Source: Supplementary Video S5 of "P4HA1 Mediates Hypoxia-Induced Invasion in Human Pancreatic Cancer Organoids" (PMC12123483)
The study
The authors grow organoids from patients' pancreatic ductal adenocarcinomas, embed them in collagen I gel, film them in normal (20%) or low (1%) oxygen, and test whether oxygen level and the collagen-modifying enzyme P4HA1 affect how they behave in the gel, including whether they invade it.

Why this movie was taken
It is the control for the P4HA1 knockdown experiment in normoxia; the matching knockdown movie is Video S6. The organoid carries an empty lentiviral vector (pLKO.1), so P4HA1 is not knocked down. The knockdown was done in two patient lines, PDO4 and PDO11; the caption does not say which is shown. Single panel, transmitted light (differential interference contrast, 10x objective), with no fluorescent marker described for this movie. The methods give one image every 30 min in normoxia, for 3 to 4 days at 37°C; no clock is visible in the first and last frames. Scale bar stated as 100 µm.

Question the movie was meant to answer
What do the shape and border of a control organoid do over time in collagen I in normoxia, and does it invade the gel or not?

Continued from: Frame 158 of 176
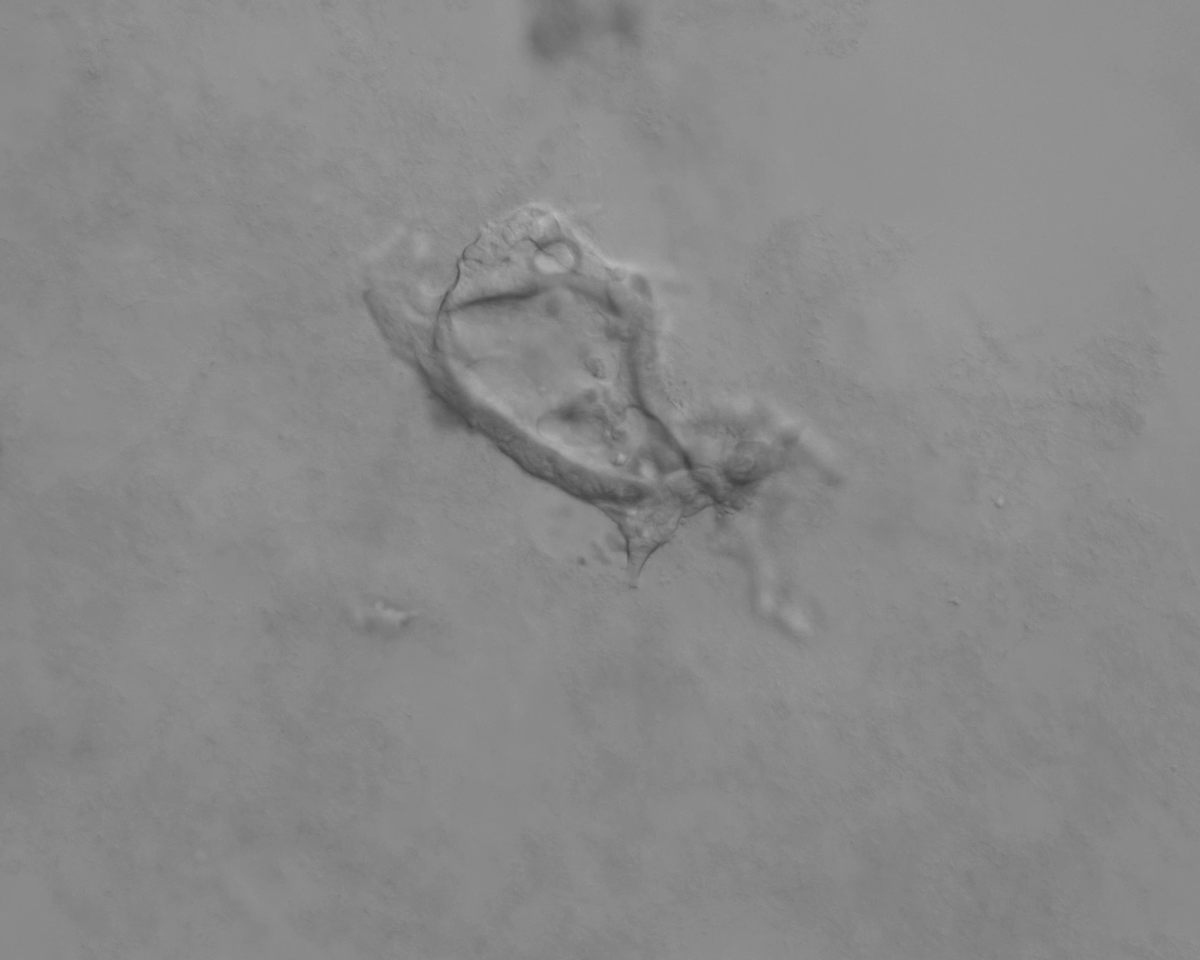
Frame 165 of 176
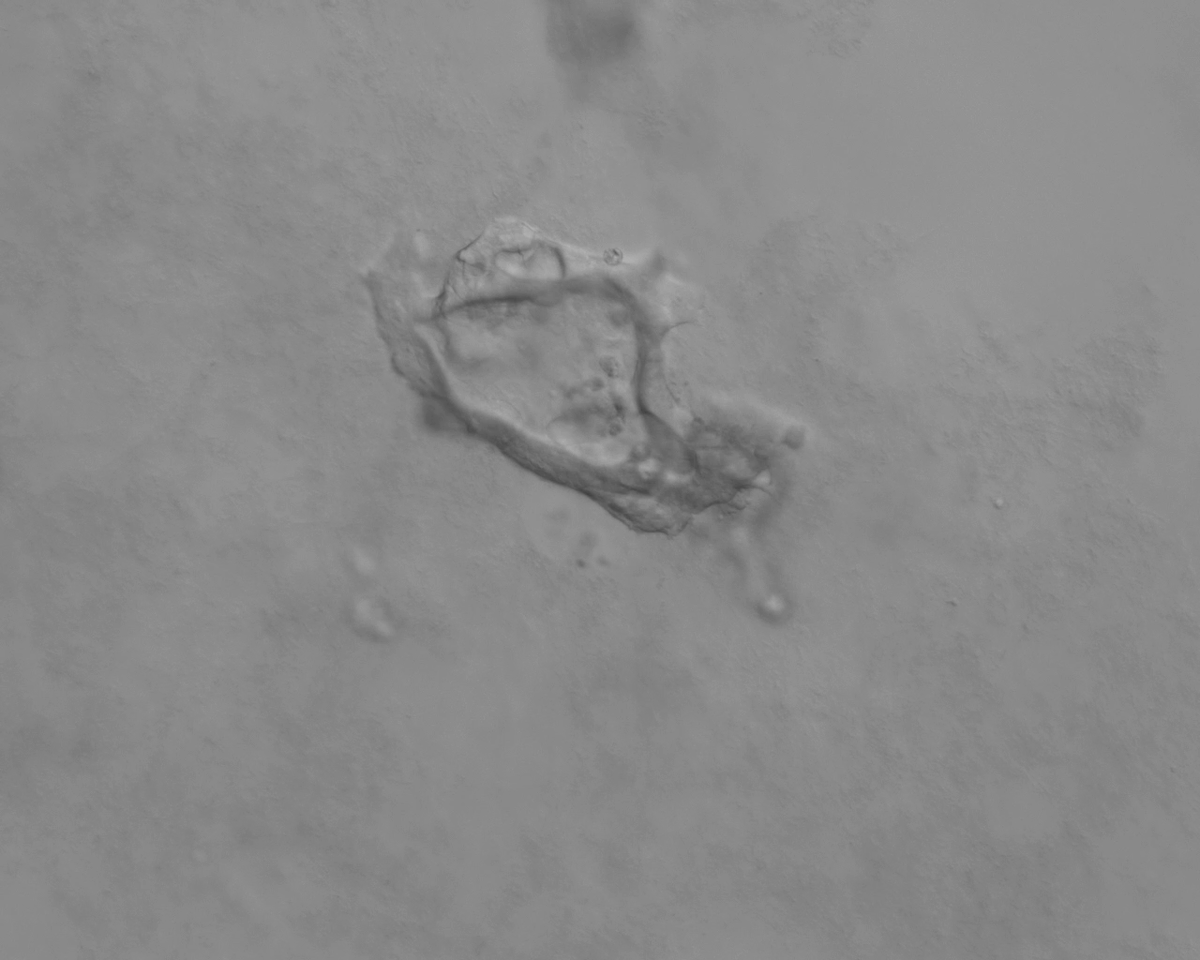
The organoid lets go of the collagen at its base and renews probing along the upper shoulder, with little net advance. The basal cone holds for about an hour, then blunts and draws back into a smooth bulge by the end, so I gave its persistence too much weight. Probably its adhesions released while actomyosin kept pulling. The upper shoulder meanwhile spreads into a thin, spiky corner, and a small granular body becomes distinct on the flank beside it, perhaps an extruded or dying cell.

At the end opposite the left finger, the oblique spike is lost late; the bent process stays attached but shortens slightly, its tip condensing into a compact bead. The vesicle under the apex widens and flattens as the dome lowers, as if squeezed against the main lumen, which stays open.

The possible single cell forks, then ends as two blurred, rounded bodies. This could be division, fragmentation, or one stretched cell with an unseen link.

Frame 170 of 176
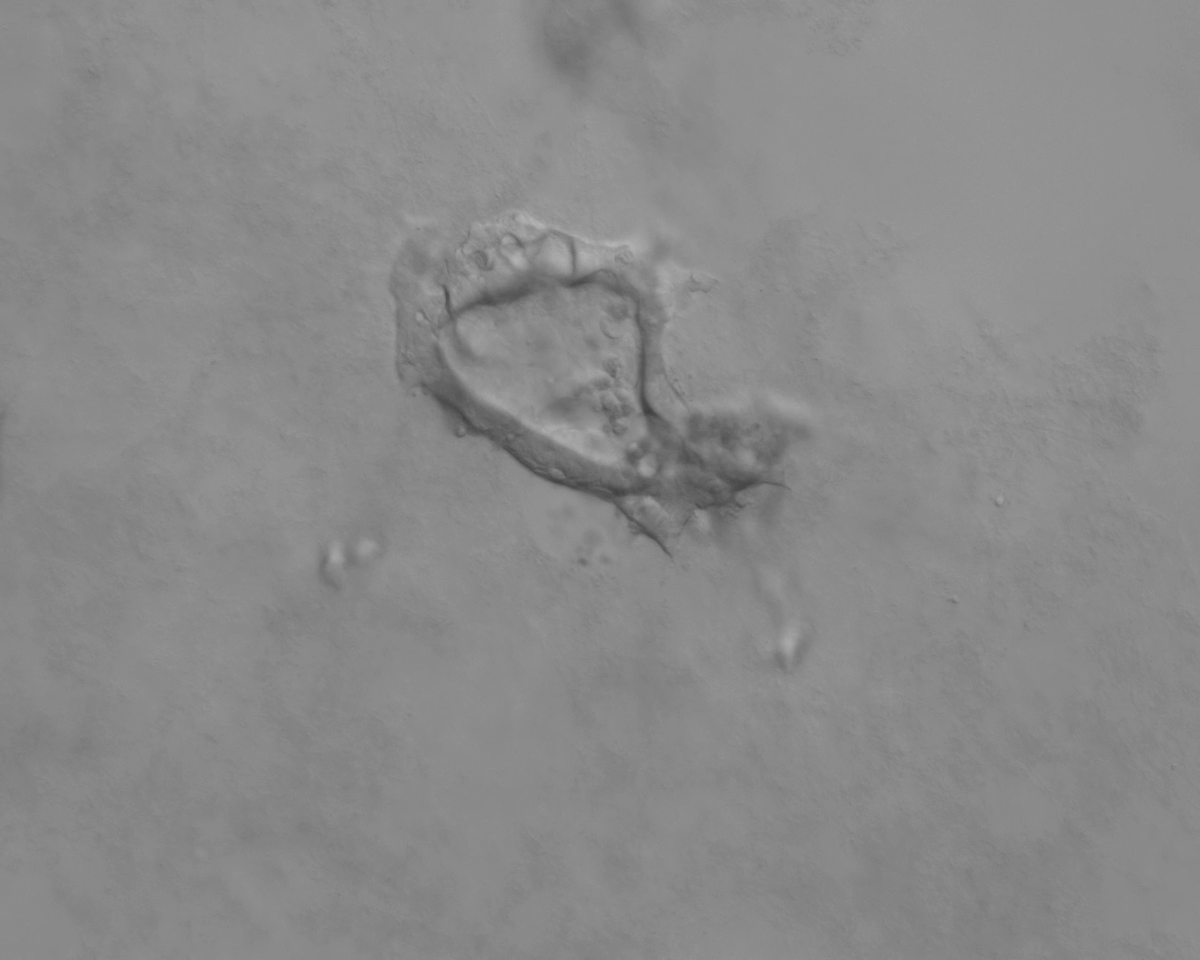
The organoid pulls in its left finger while cells at the base reach out again, another exchange of grip without net invasion. The finger loses its pointed tip and shortens over the interval into a thick, rounded wall, probably as adhesions release and tension draws its cells back. The base stays blunt for about 90 minutes, then forms a sharp cone within the last hour, so its earlier retraction did not end probing there. The upper shoulder's spikes lengthen, then shorten again.

At the opposite end, the bent process reaches farther and thins toward a compact bright tip, while a short spike forms nearby. The process may be stretching behind a leading cell, but its faint link leaves detachment possible.

Under the apex, several small rounded compartments now flank the vesicle, perhaps vacuoles, small lumens or rounded cells. The main lumen stays open.

The two distant bodies come together, then part again while shifting position together. This favours a motile, changing cell or linked pair over fragmentation; division remains unproven.

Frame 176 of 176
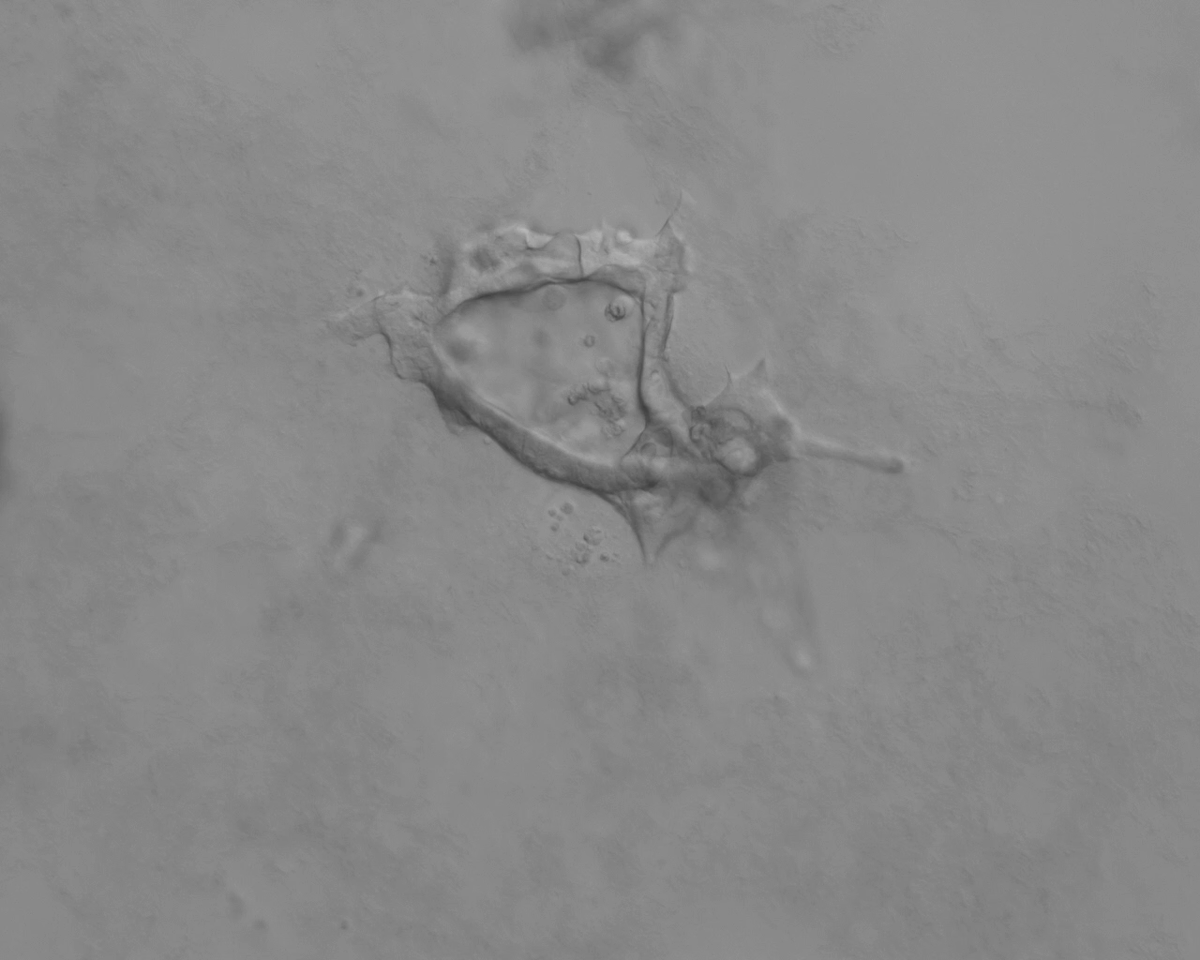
The organoid ends the movie still invading as a cohesive, many-armed group. The left finger regrows from about an hour in and finishes as a frayed extension, so its withdrawal was another pause. The upper shoulder's spike retracts as the corner turns upward, while the basal cone blunts and then sharpens again. At the opposite end, a process blurred for about 90 minutes appears as a straight rod with a knobbed tip. A focus shift in the last frame probably revealed much of it, so its sudden clarity is not rapid growth. The bent process shows a continuous neck for much of the interval, which argues against detachment.

The lumen stays open with shed cells inside, so luminal organisation persists alongside invasion. Shortly before the end the two distant bodies come into sharp focus: one is angular and spread, the other smaller and rounder, with clear gel between them and the organoid. That makes separate cells more likely than tips of hidden processes, though whether they came from this organoid or arose by division stays unresolved.

Over about 3.5 days, this control changes from a smooth cyst to an irregular, invasive organoid, through repeated, reversible protrusion and traction rather than steady advance. P4HA1's contribution cannot be judged without the knockdown.

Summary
The organoid is an epithelial cyst of pancreatic cancer cells whose secretion probably inflates a lumen while its outer cells grip collagen I. It swells and seems to turn for about 2.5 h, then collapses at about 3 h, losing nearly a quarter of its outline, probably by losing luminal fluid. Between 3.5 and 6.5 h a corner left by the collapse becomes a leading edge. The surrounding collagen moves in toward the organoid from the collapse until about 10 h, and only weakly later, so traction on the gel is visible. By 12.5 h the organoid is a spindle with protrusions at both ends.

From then on its cells extend, retract and regrow protrusions at several sites. This suggests actin-driven probing, actomyosin traction and adhesions that often fail, although none of these molecules is labelled. Its length gains little after about 33 h, but its outline widens by roughly 40% between 39 and 66 h, probably mainly because the lumen inflates; by the end it covers about twice its starting area. The lumen reopens clearly by 38 h, grows by about 40% in section at 50–57 h as a neighbouring vesicle collapses, and stays open with shed cells inside. A process outside the focal plane persists near one end from about 37 h. At 87.5 h the organoid is angular, many-armed and cohesive. A possible detached cell, first glimpsed at about 50 h and apart from 60 h, ends as two paired bodies.

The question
The control organoid invades, and the movie answers this clearly for this one organoid. Its border changes from smooth and closed (frame 1) to an elongated body with a leading strand (frame 26), then to an irregular outline with several protrusions (frames 100, 145 and 176). Invasion is collective, intermittent and partly reversible. Single-cell escape is only partly supported: the bodies look like separate cells when in focus (frame 175), but their origin lies outside the focal plane. One focal plane cannot give total invaded volume. The movie alone does not test P4HA1 or oxygen. In the matching knockdown movie (Video S6) one organoid stays a rounded, repeatedly swelling cyst with only short points. Yet another normoxic empty-vector organoid (Video S7) also stays mostly rounded, so controls vary and replicates are needed.

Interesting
1. Invasion starts from a corner left by the collapse, within hours. Lost pressure or retained adhesions might prime leader cells. The sequence is clear, but causation is a guess from one event, and collapse is not sufficient everywhere: the knockdown organoid in Video S6 drops about a quarter of its outline within half an hour, then rounds up and refills without a strand. The knockdown confounds that comparison. Puncturing control and knockdown cysts by laser, or blocking swelling with a CFTR inhibitor, while imaging actin and paxillin would test it.

2. The lumen reopens and persists while the outer cells invade, so these cells may keep apical–basal order during invasion. I am fairly confident of the space, less so of its polarity. Staining ZO-1, ezrin and laminin, with a dextran leak test and 3D imaging, would check polarity and sealing.

3. Most protrusions retract, yet some sites are reused; the left finger repeatedly regrows near its earlier limit. Mouse pancreatic cancer organoids in collagen also extend and retract branches and deform the matrix plastically [PMC9445099]. Here earlier probing may leave aligned or digested collagen that guides later attempts, or the finger may simply stay anchored. Reuse is well supported; matrix memory is speculative. Collagen reflection imaging with traction mapping, with and without MMP or myosin inhibitors, could separate these.

